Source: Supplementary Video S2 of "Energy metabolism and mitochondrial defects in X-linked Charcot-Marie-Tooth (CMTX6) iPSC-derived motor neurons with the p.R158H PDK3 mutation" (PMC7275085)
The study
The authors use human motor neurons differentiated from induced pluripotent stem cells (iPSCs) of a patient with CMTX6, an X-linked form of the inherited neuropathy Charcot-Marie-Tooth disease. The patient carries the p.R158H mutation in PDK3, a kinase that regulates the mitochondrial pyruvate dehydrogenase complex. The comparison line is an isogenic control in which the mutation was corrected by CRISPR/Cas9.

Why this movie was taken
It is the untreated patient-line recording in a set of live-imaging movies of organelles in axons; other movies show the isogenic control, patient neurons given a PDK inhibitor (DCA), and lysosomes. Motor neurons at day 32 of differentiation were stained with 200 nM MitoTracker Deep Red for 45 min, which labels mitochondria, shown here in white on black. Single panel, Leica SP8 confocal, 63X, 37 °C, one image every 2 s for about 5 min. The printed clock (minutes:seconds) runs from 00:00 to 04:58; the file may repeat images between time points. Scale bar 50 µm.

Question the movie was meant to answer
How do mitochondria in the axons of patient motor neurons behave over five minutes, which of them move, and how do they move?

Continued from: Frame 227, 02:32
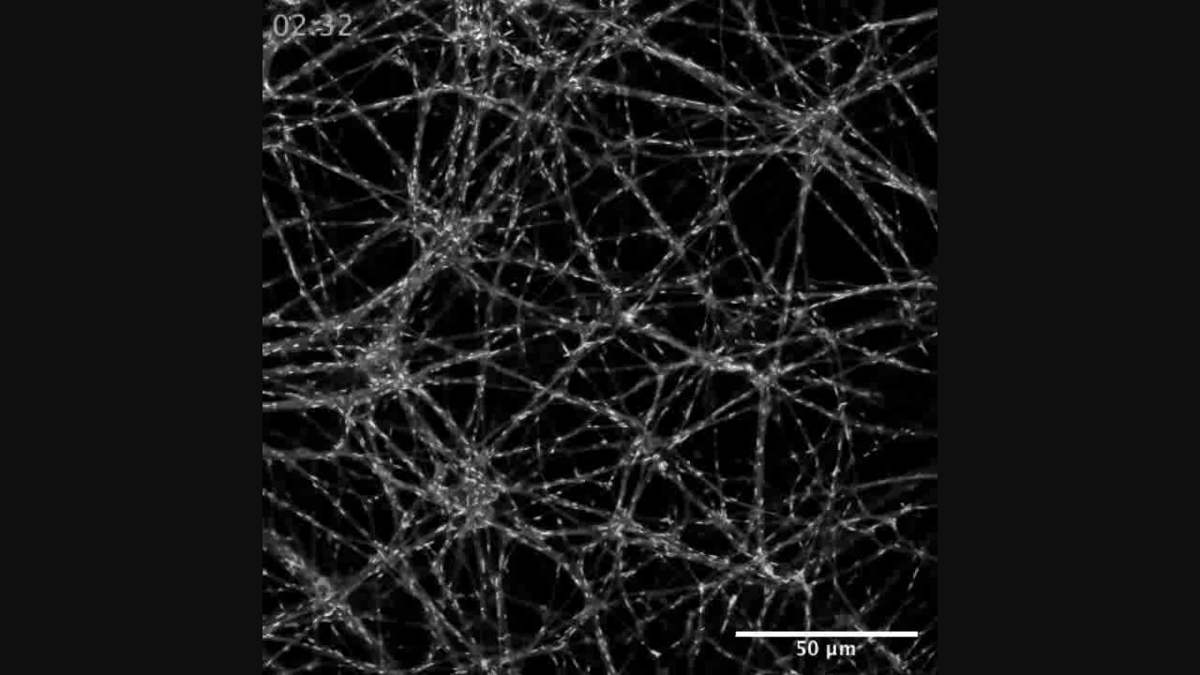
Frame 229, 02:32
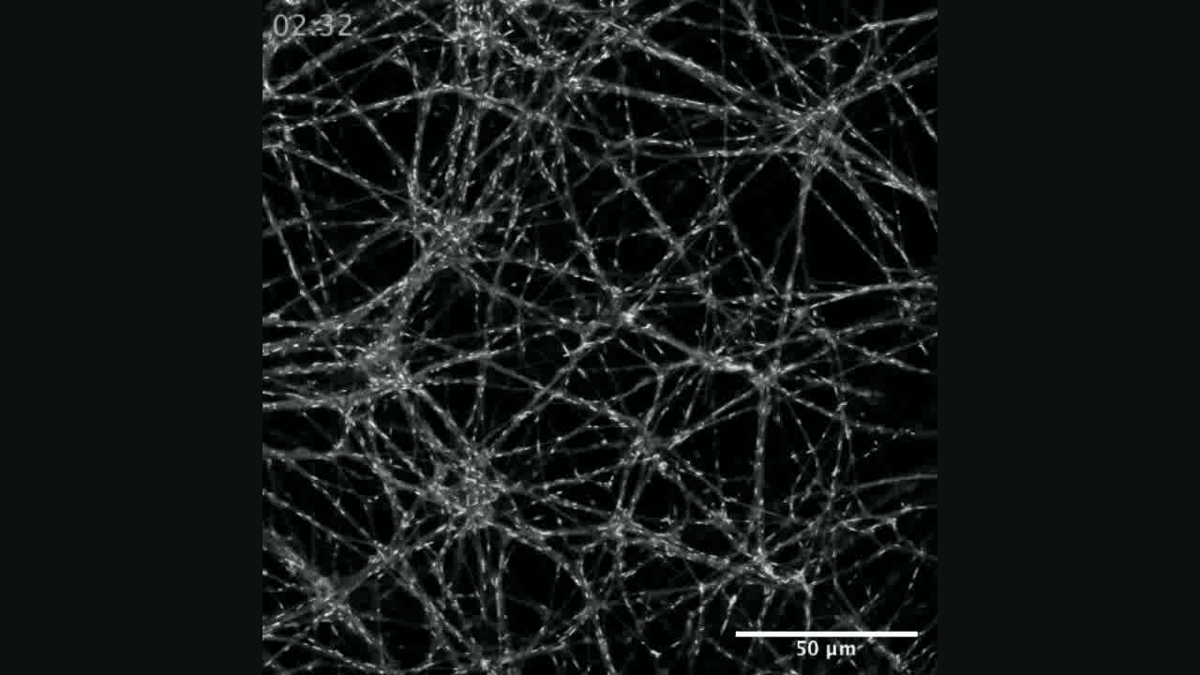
The mitochondria in these patient axons show no new behaviour, because the clock remains at 02:32 and the file is repeating that moment. The rods and gaps keep their places along thin axons, and the compact cluster beside the crossing neurite is unchanged, but its stop cannot be counted as any longer. The slight overall change in tone comes from the video file and says nothing about mitochondrial membrane potential.

The forked pair in the middle of the mesh looks the same in both copies: a longer upper arm and a short lower one that meet at the branch. The shortening of the lower arm is therefore not flicker, but both mitochondria are still there, so it does not show that one departed. With no time passing, nothing is added about motor speed, direction or any effect of PDK3 R158H.

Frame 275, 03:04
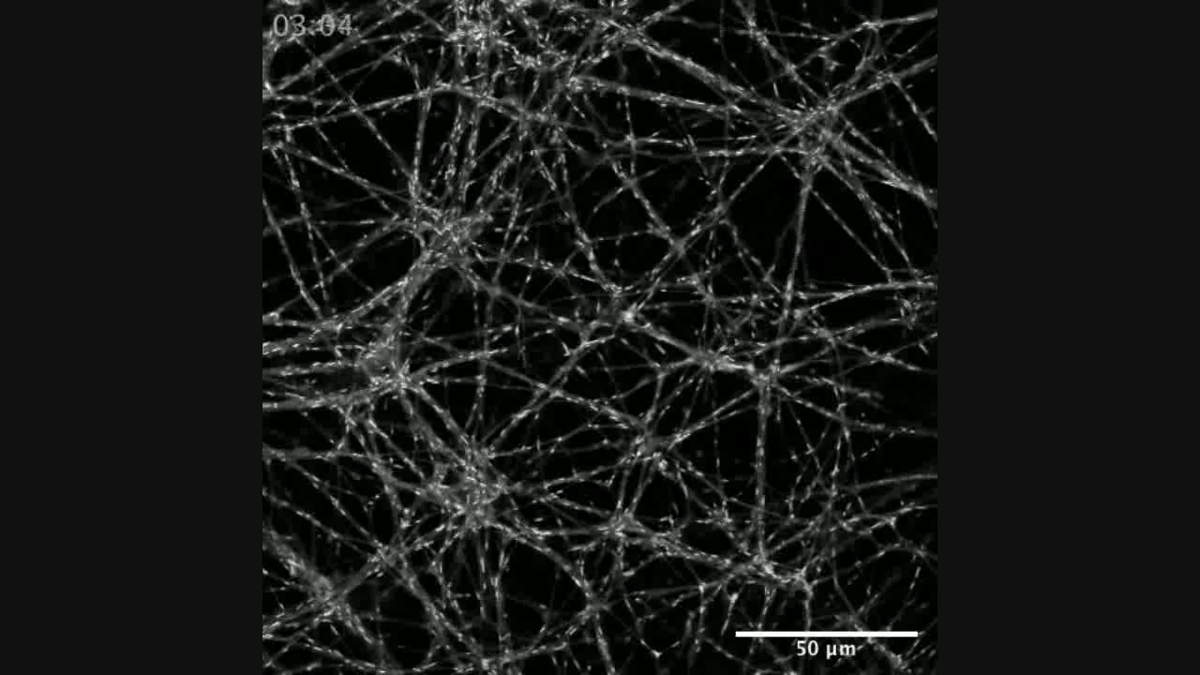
Motor-driven transport continues on the thin axons of these patient neurons, while most mitochondria stay docked or paused. The longest run so far takes a small mitochondrion about 37 µm along a sparse axon away from one knot, from 02:34 to 03:02, at 1.3 µm per second with hardly a stop, passing many stationary rods on the way. A second moves at about 0.9 µm per second along a long axon from 02:46 and is still going at 03:04. At 03:00 a mitochondrion starts across the almost bare curved axon beside the compact cluster, in the opposite direction to the one that crossed it in the first minute. That axon thus carries traffic both ways, which suggests that both kinesin and dynein operate on it, unless it is two axons lying together.

Such long runs past parked neighbours show that stationary mitochondria do not block the track, and that their immobility comes from their own anchors or motors rather than from a jam.

The packed stretch of mitochondria on the fascicle right of the centre keeps its brightness, so there is no sign of dispersal. After three minutes, any effect of PDK3 R158H is not a visible arrest.

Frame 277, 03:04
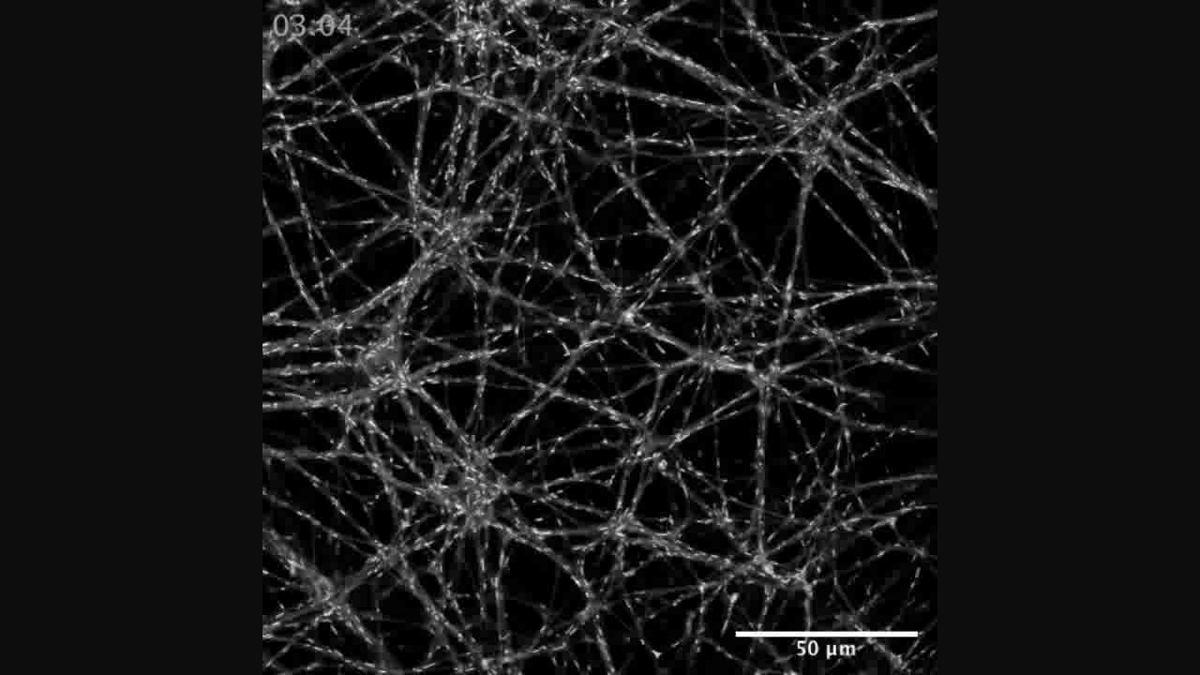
The mitochondria in these axons show no new movement, because the clock stays at 03:04 and the file is repeating that moment. The same rods and gaps line the thin axons in both copies. The darker, blockier haze comes from the video file and does not indicate depolarization.

The bright stretch on the fascicle right of the centre is still densely packed with mitochondria, and how continuous it looks varies between copies with no time passing, so its texture is no measure of mitochondria sliding apart.

The compact cluster beside the crossing neurite is still at the site it has held since the start. That fits long-term docking or retention in a small swelling better than a short pause, although individual members could have been exchanged unseen. Such a cluster need not result from PDK3 R158H.

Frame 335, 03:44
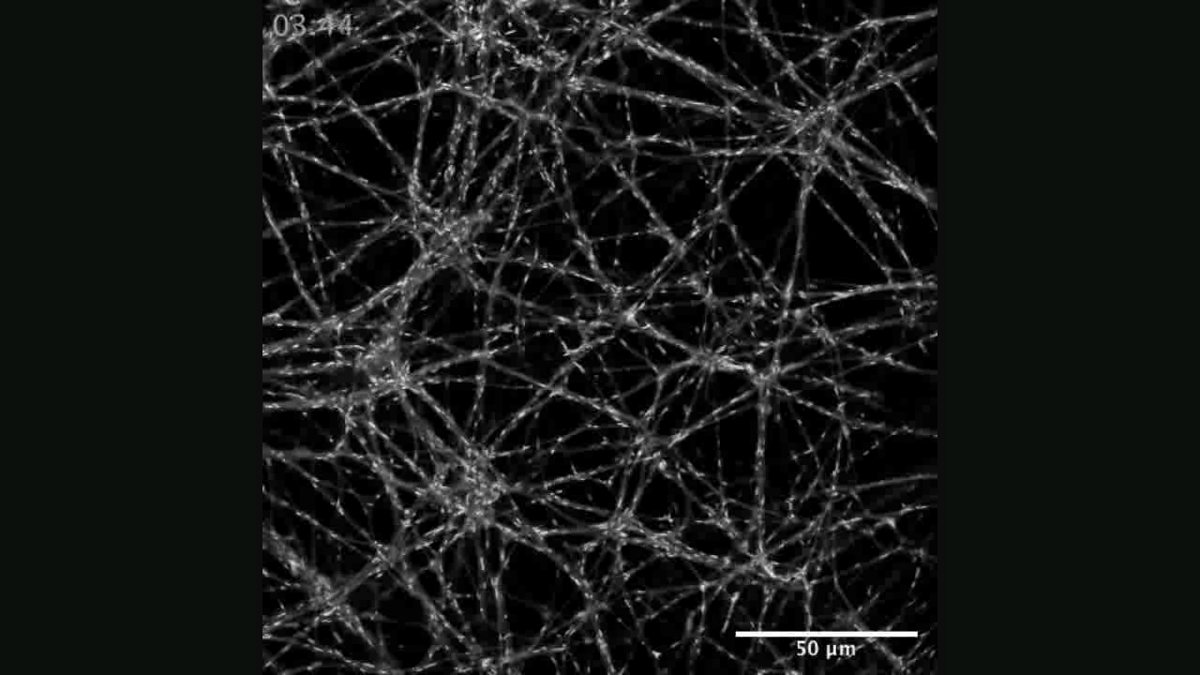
Mitochondria in these patient axons keep the same division of behaviour over 40 seconds: most stay docked or paused, while a few travel. The one on the nearly bare curved axon completes its crossing by about 03:18, having covered some 17 µm in 18 seconds, against the direction of the first-minute run. The one on the long axon keeps about 1 µm per second and covers another 12 µm before it leaves the mesh near 03:16.

The compact cluster beside the crossing neurite and the packed stretch on the fascicle right of the centre both persist, which strengthens the case for anchoring or retention in a swelling. The forked pair in the middle of the mesh still has both arms, so it too belongs to the lasting stationary pool.

Near the lower knot, a bright rod that lay apart from any visible axon disappears between 03:12 and 03:20, after creeping only a few micrometres. It shows no run away from its site, so it probably left the focal plane. Stocking stays even, with no sign of progressive arrest.

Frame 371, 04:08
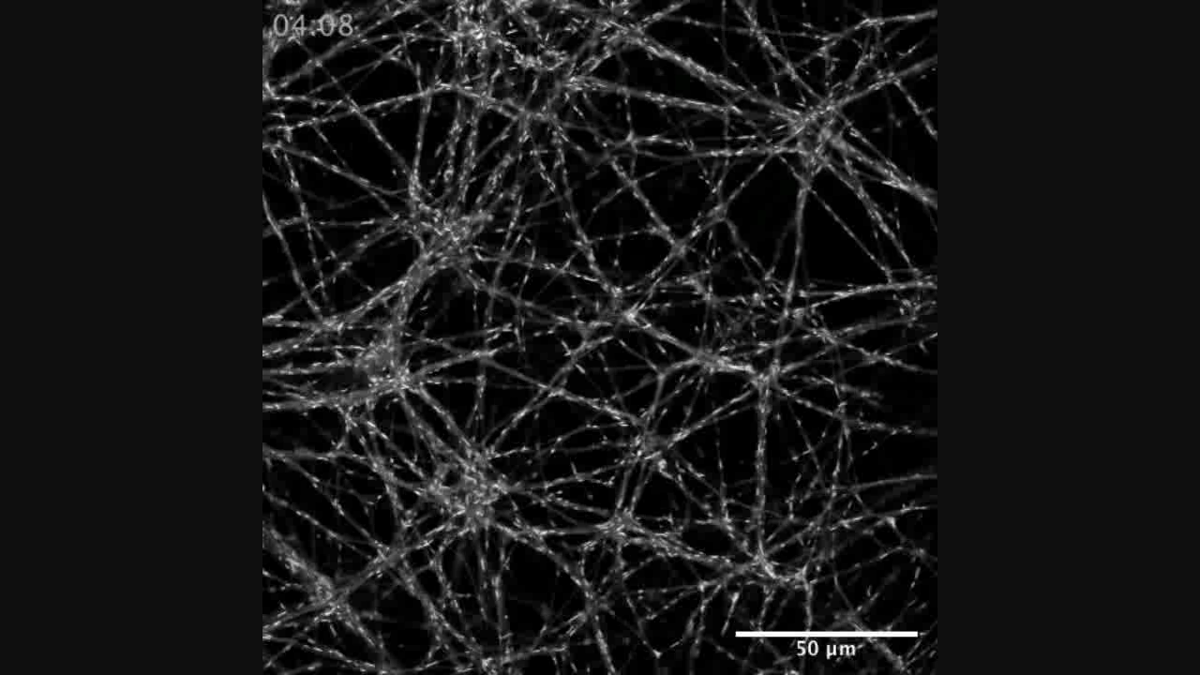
A mitochondrion runs from a knot toward the crossing with the compact cluster, while most others stay docked or paused. It leaves about 03:50 and covers 18 µm of thin axon by 04:08 at a steady 1 µm per second. In the first seconds another had left that crossing along a neighbouring axon in roughly the opposite direction, so traffic between the same two places goes both ways, although the axons' polarities are unknown.

The forked pair in the middle of the mesh keeps both arms. The lower arm is short and the meeting point bright, but neither mitochondrion leaves, so small turns or flexing of the branch are enough to explain the varying outline, and the site is not a run.

The compact cluster remains at its site, consistent with long-term retention, and the packed stretch on the fascicle right of the centre keeps its brightness within a few per cent, so its mitochondria are not dispersing. The moving mitochondrion approaches the cluster's crossing without any visible change in the cluster itself. Stocking remains even.

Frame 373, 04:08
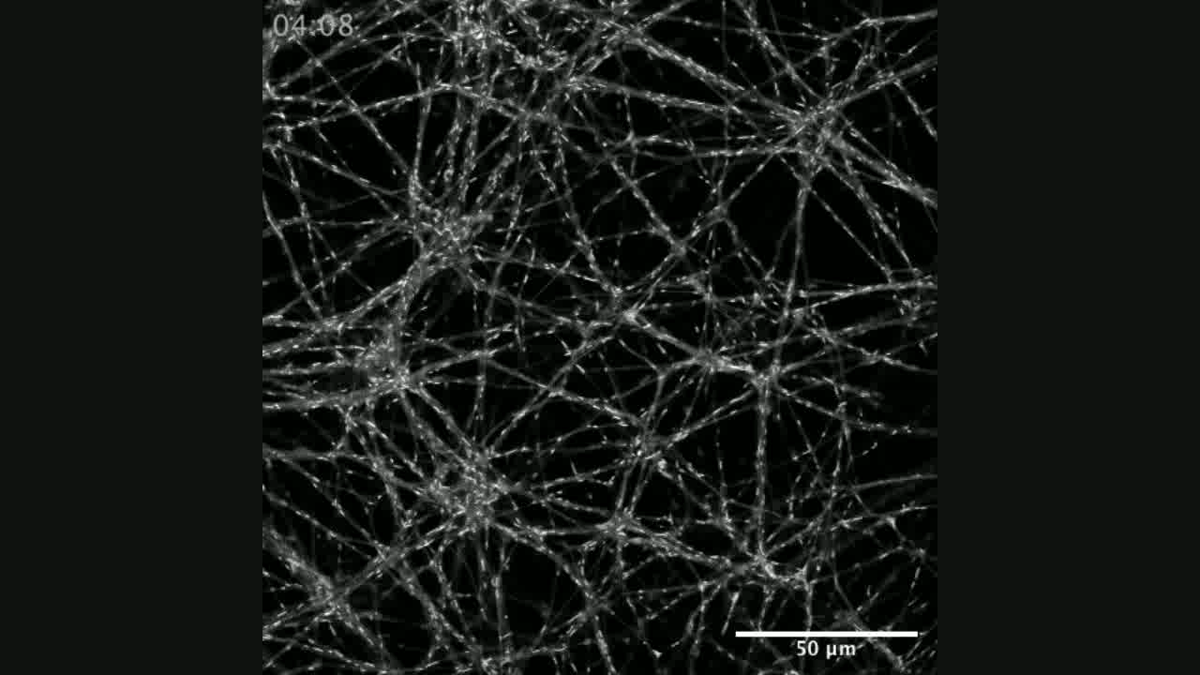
The mitochondria in these axons show no new movement, because the clock stays at 04:08 and the file is repeating that moment. The same rods and gaps line the thin axons in both copies, and the slight lift in background tone comes from the video file, so it is not dye leaking from depolarizing mitochondria.

The packed stretch on the fascicle right of the centre is densely filled with mitochondria in both copies, and small changes in compression alter how continuous it looks. The compact cluster beside the crossing neurite is also in place, but its stop cannot be counted as any longer. With no time passing, nothing is added about the mobile mitochondria or the effect of PDK3 R158H on them.

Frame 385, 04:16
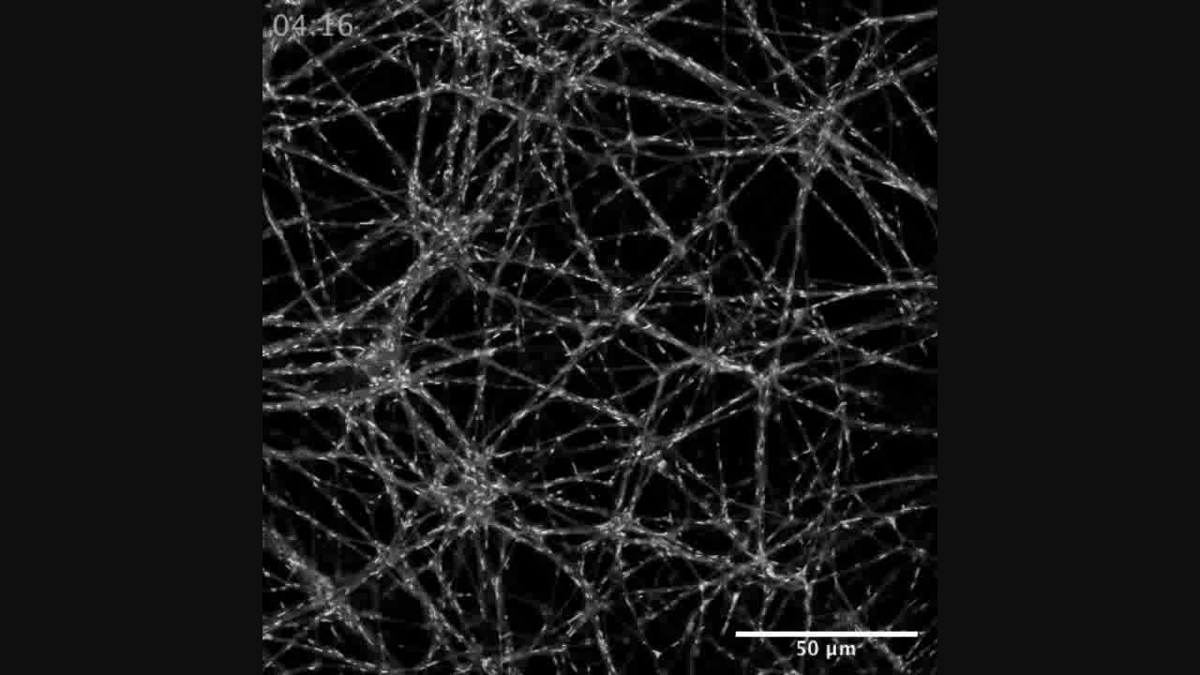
Most mitochondria in these patient axons stay docked or paused over these eight seconds, but at least three fast runs are under way. On the fascicle that leads to the far end of the packed stretch right of the centre, one mitochondrion advances about 12 µm toward that stretch at 1.4 µm per second. On a sparse axon beyond the lower knots, another covers about 11 µm. A third starts at 04:12 on the axon that carried the 37 µm run, along the same route and in the same direction, and makes 5 µm in four seconds. These are among the fastest seen, so at least some motors in these patient neurons still work near full speed.

Where thin axons meet the fascicles at the margin of the mesh, most bright rods match from step to step, so they are not on continuous runs. The compact cluster beside the crossing neurite remains, which still favours long-term retention.

The rods look crisper and the haze between them dimmer at the end, but this happens with the clock already at 04:16, so it comes from the video file and is neither depolarization nor fission.

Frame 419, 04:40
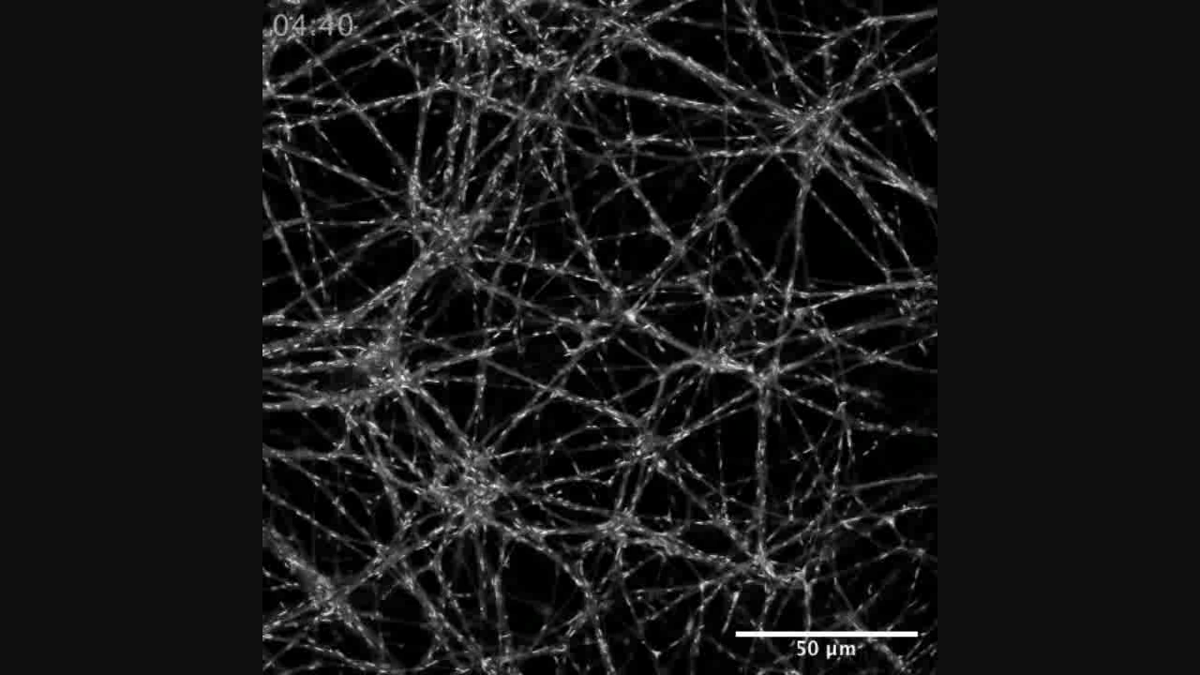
Mitochondria in these patient axons keep a large stationary pool over these 24 seconds, while several complete long runs. The one on the fascicle leading to the packed stretch goes another 13 µm and reaches the node at its end by 04:28. The small one on the sparse axon leading away from a knot covers about 32 µm more by 04:38, at 1.4 µm per second, repeating the route and direction of the 37 µm run. Two similar passages in the same direction fit a track on which one motor type regularly wins, but two are too few to show a bias.

Around the two large knots and along the fascicle joining them, many bright rods stay recognisable at each step while the neurites hold still, so these mitochondria are docked or in long pauses. The compact cluster and the packed stretch both persist, which favours lasting retention at both sites.

The knots gain no obvious pile-up and the thin axons do not empty, so any imbalance in traffic caused by PDK3 R158H is too small or too slow to see here.

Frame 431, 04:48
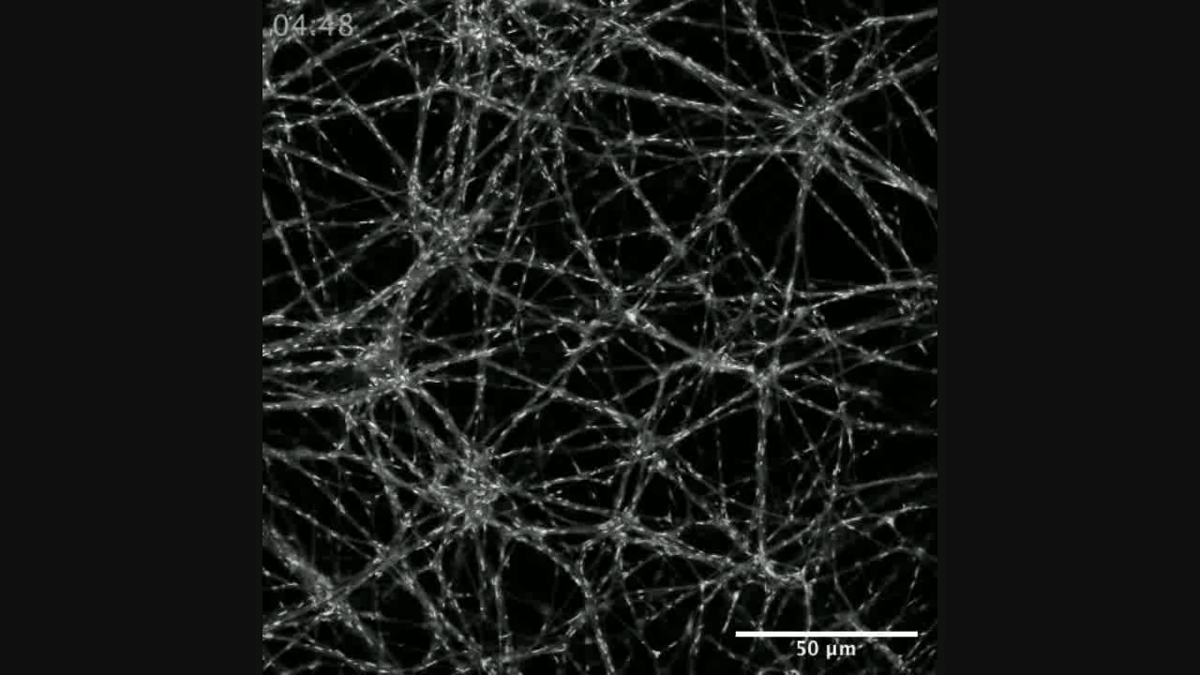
Most mitochondria in these patient axons remain docked or paused over these eight seconds, and one can be followed as it leaves a thick fascicle. It runs along a thin, nearly bare axon that drops away from the fascicle and covers about 7 µm, close to 0.9 µm per second. Its steady progress along an otherwise empty path makes transport by a single motor type the likely cause.

At the crossing near the centre of the mesh, a bright group keeps its place at every step, and many rods around the neighbouring knot and on the fascicles leaving it can be matched throughout. Bright mitochondria at a crossing could be held where axons swell or contact one another, or could simply lie in overlapping axons; the dye cannot separate these.

The packed stretch on the fascicle right of the centre looks less continuous at 04:48, but its overall brightness is unchanged, so I do not count this as dispersal.

